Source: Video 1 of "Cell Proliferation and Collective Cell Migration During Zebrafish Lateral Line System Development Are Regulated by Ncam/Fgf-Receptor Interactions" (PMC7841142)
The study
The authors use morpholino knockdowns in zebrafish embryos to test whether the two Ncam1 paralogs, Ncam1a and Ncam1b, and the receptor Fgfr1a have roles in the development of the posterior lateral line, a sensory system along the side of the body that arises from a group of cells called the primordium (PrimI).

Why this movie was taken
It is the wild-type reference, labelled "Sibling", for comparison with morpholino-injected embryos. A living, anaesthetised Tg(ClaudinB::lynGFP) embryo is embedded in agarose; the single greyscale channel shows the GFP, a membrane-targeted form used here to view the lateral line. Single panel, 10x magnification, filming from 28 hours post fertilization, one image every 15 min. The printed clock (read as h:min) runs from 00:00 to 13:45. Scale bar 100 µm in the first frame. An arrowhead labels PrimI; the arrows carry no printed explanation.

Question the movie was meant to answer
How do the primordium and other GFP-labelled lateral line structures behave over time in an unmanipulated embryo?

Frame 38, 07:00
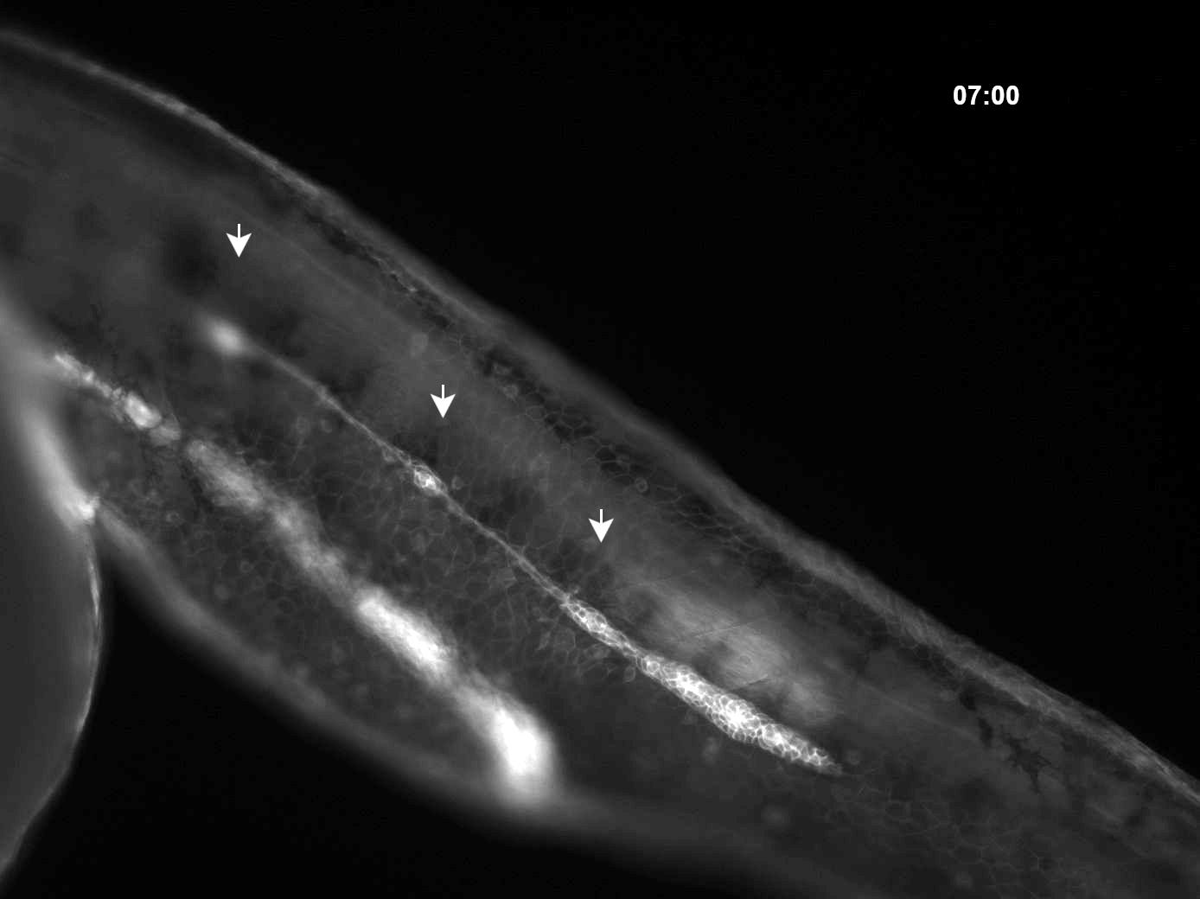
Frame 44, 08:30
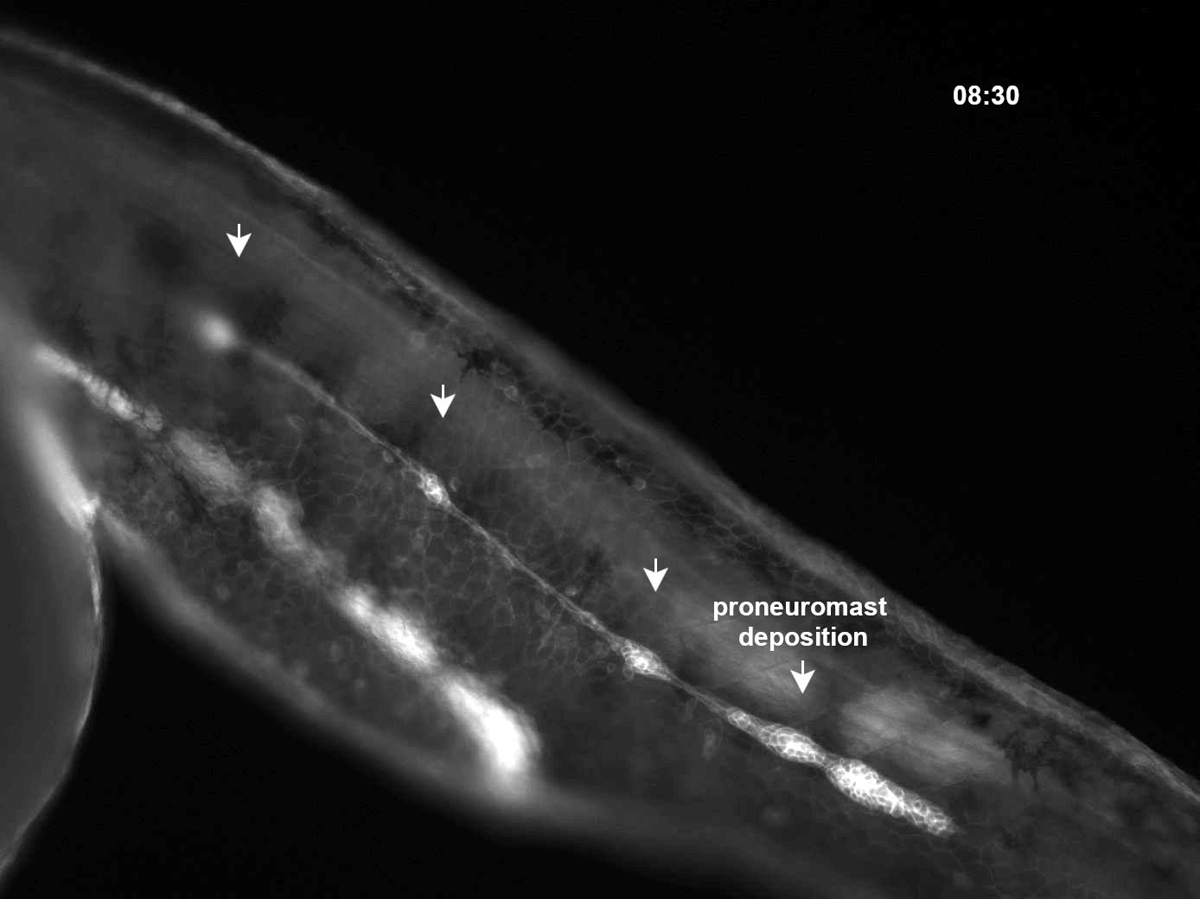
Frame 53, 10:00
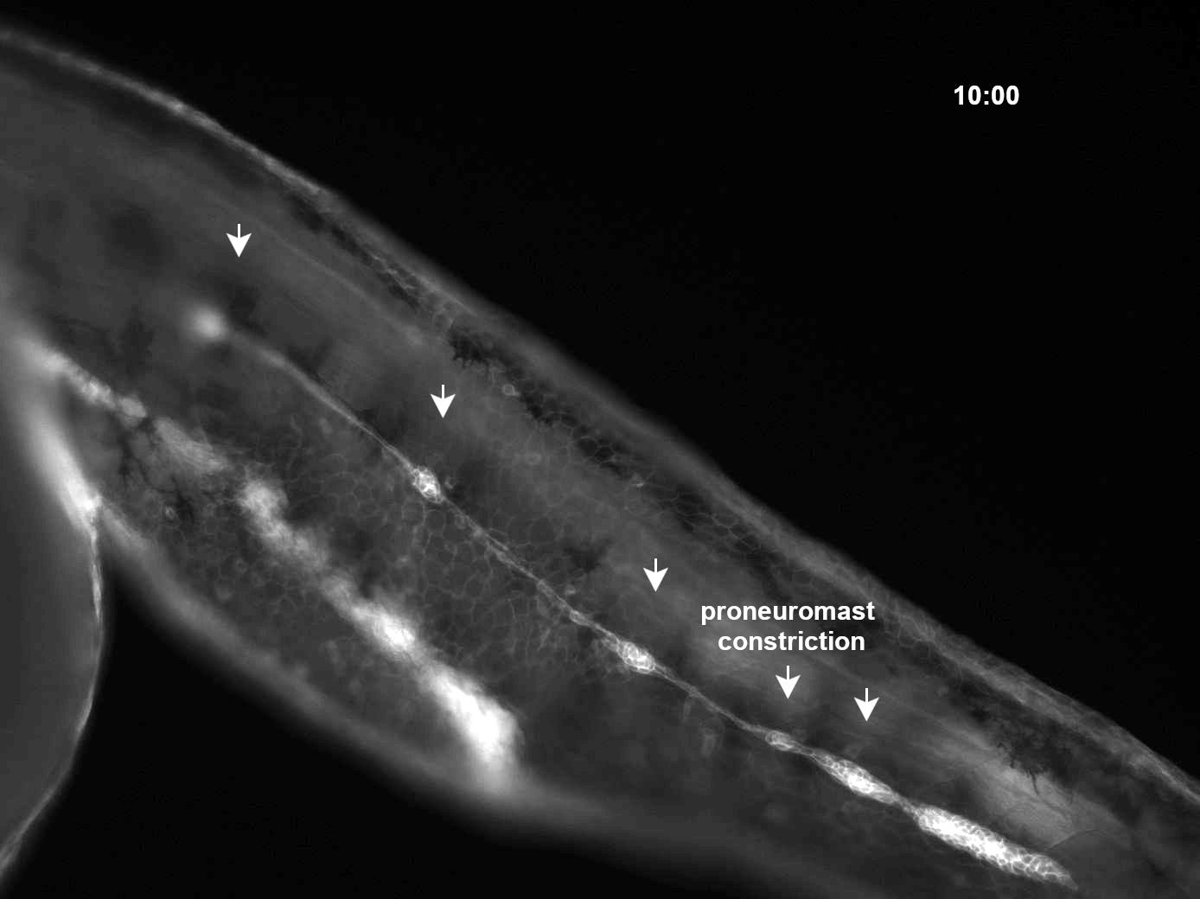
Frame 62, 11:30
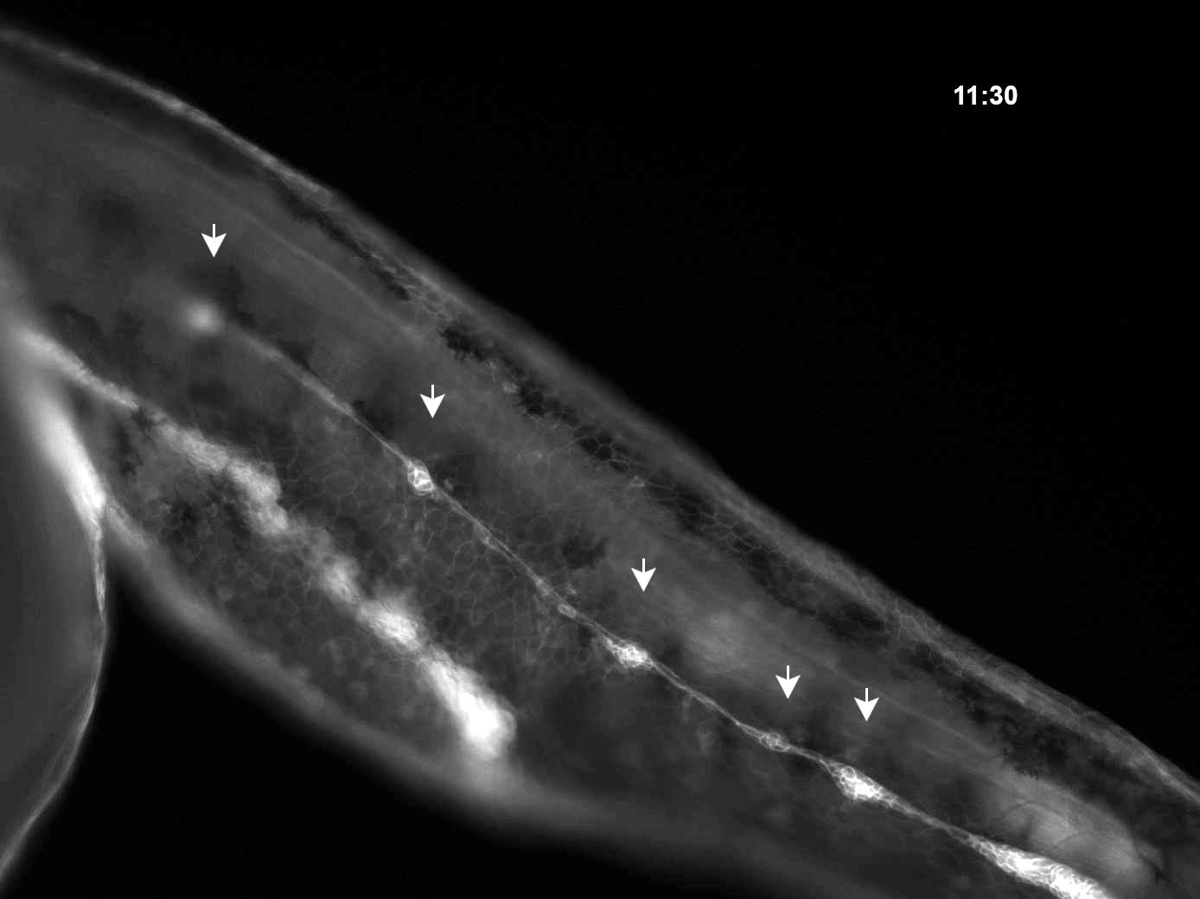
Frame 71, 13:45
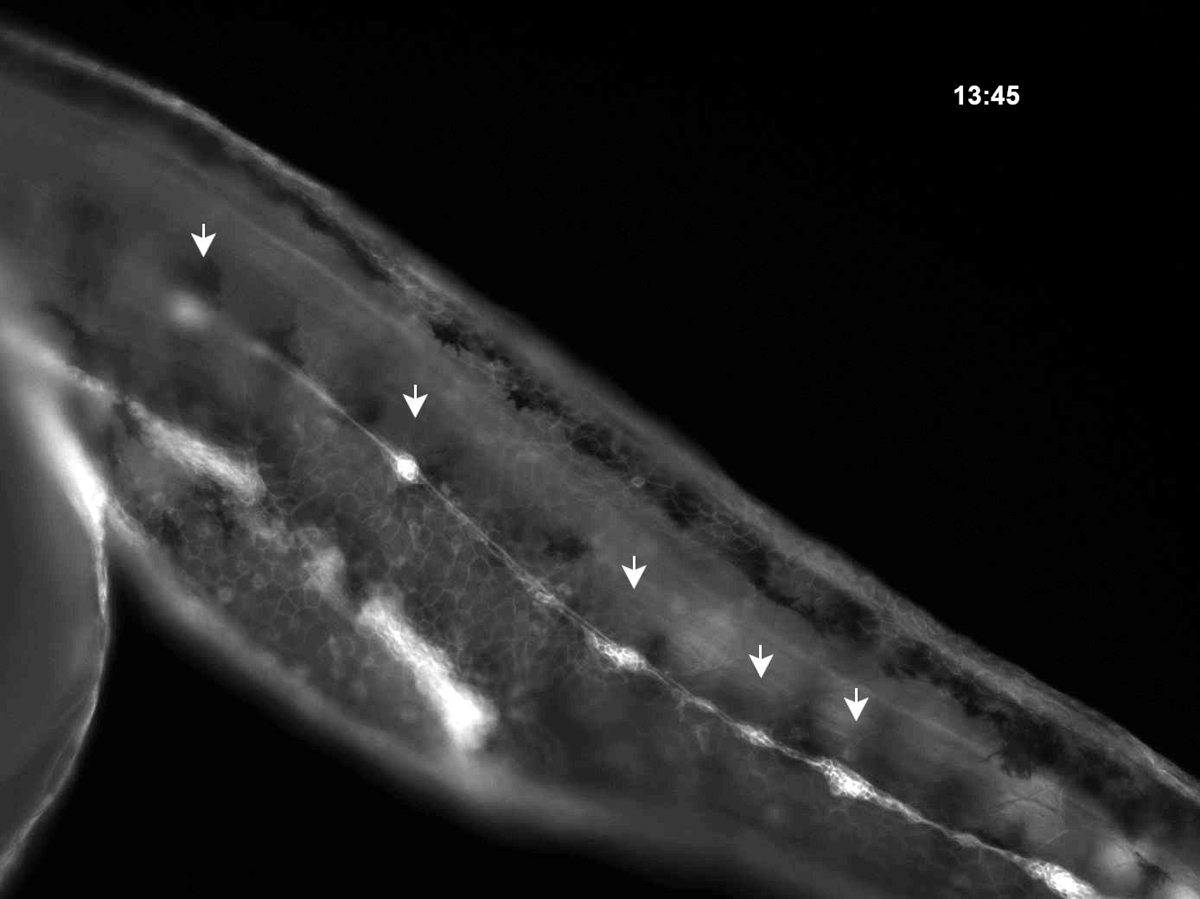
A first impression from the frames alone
One shed group splits unequally, and the small part stays as a discrete knot. Seen: the group behind the 08:15 waist carries a shallow second waist. A handful of cells at its headward end stops by about 09:15-10:00 while the larger part creeps on. The authors label this 'proneuromast constriction'. The knot persists for about four hours and lengthens slightly along the strand. It sits roughly 60% of the way from the previous main cluster to its larger partner, so it interrupts an otherwise regular spacing. Inference: it could be a second small rosette, a rosette split by uneven towing, or an aggregate of interneuromast cells. The background does not explain why only this one of the shed groups splits so clearly. If it happens in some unmanipulated embryos, it could be miscounted as an extra neuromast or a deposition defect in morphants.

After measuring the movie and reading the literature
A few cells pinch off a shed cluster
In one unmanipulated fish embryo, a knot of probably four or five cells pulled away from the rear of one newly shed sensory-organ cluster and stayed as a separate clump for almost four hours; what the cells are and why they separated cannot be told from this film.

What cannot be tested comes first. This film has no apical marker, nuclear count or later fate, so the identity of the knot and the reason it separated remain unknown. The one available test, central brightness, failed to separate the knot from true clusters.

What is seen is secure, but it is one event: 1 of 3 groups whose shedding is visible, in 1 of 6 embryos viewed. The zebrafish primordium sheds clusters of about 30 cells joined by a thin strand of interneuromast cells. At 08:15 a shoulder lies at the headward end of one shed group; the neck thins until, at about 10:00, only strand-level signal joins the two. The knot keeps 13-18% of its partner's GFP to the end of filming, suggesting four or five cells, with no growth or dispersal. It sits about 60% of the way between main clusters, as stated.

Two stated details were wrong. It creeps tailward until about 10:45, then slips headward about 20 µm against skin and muscle that barely move. It alternates between rounded and spindle forms rather than lengthening. Nor is it the only thickening on the strand, though it is the brightest.

In the control-morpholino film, one block separates into two near-equal clusters, a related but different event. None of five other films shows a discrete small knot, though only that one is a fair test.

I favour a lagging handful of cells left as a clump of linking cells, at about 60%. A mini-rosette (25%) is not excluded: the knot condenses late and is at times ring-like, though it does not grow. Stretch along the strand would explain the slip, but crawling would too, and the primordium front did not surge beforehand.

The authors printed 'proneuromast constriction' on the knot, but the text read does not discuss it, and Figs 1 and 5 and Supplements S1, S2, S8 and S9 neither plot nor show one. The nearest paper opened, PMC13405218, reports rosettes splitting when trailing cells lag, sometimes in control embryos, rarely in mature trailing ones. What is left is a single filmed example of an unequal remnant. It cautions against scoring one such clump as an extra organ or as fragmentation; how often it happens needs many siblings, ZO-1 imaging and follow-up.

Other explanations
1. Unequal division of a rosette, leaving a mini-rosette: about 25%, raised because the centre test failed to exclude it. FOR: ring-like outline at times, late condensation and a centre ratio like full clusters, rosettes can split under stretch. AGAINST: no growth, no lasting rounding-up, shape alternates; splitting of mature trailing rosettes was seen in only 3/44 primordia.
2. Early intercalary neuromast: about 8%. FOR: condensation. AGAINST: these form over about two weeks with proliferation; integrated signal flat.
3. A rounding or dividing cell adding brightness around 12:30-13:00: about 5%. AGAINST: does not explain nearly four hours.
4. Skin cell, debris, caption or focus artefact: under 3%. AGAINST: traced from within the shed group and moves about 20 µm against nearby skin.

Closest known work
NEAREST: PMC13405218 (Development 2026; opened by passages; preprint PMC12190344 seen in search only). Same: same reporter, rosettes split when trailing cells lag, sometimes also in control embryos. Differs: mainly immature leading rosettes inside the primordium; mature trailing ones in 3/44. LEFT AS NEW: one example of a roughly 15% remnant separating from a group during shedding, followed for nearly 4 h, with a headward slip.
PMC5235355 (eLife 2017; opened by passages): peripheral primordium cells become interneuromast cells; clusters of two or more are scored, more with Notch activation. Differs: no filmed origin in an unmanipulated fish in the passages read.
PMC3957165 (eLife 2014; opened by passages): interneuromast cells laid down as a chain; clusters later become intercalary neuromasts. Differs: days later.
PMC12190404 (preprint 2025; opened by passages): unstable deposited neuromasts in sox2/sox3 morphants; some cells rejoin the primordium. Differs: manipulated embryos.

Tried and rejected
Frozen or spliced frames as cause: rejected. Skin patch: rejected. Steady lengthening: rejected. Growth: not found (frames 49-50 discarded because the peak finder merged knot and cluster, frame 51 gives 0.20 with the neck still present).
Failed or unfavourable: phase-correlation drift gave near zero without a control and was replaced by patch tracking with one; direct 59-to-71 matching of one skin patch jumped to -27 px at low score 0.55, while its stepwise track gave about -1 px; centre brightness did not separate knot from rosettes; knot condenses late, against my reading; no front surge before separation; no repeat in 5 movies. The same profile method does detect the Video 2 pair (665/736 px separating to 642/812) and a weak thickening near 515 px (peak about 300). Video 3 profiles not used.

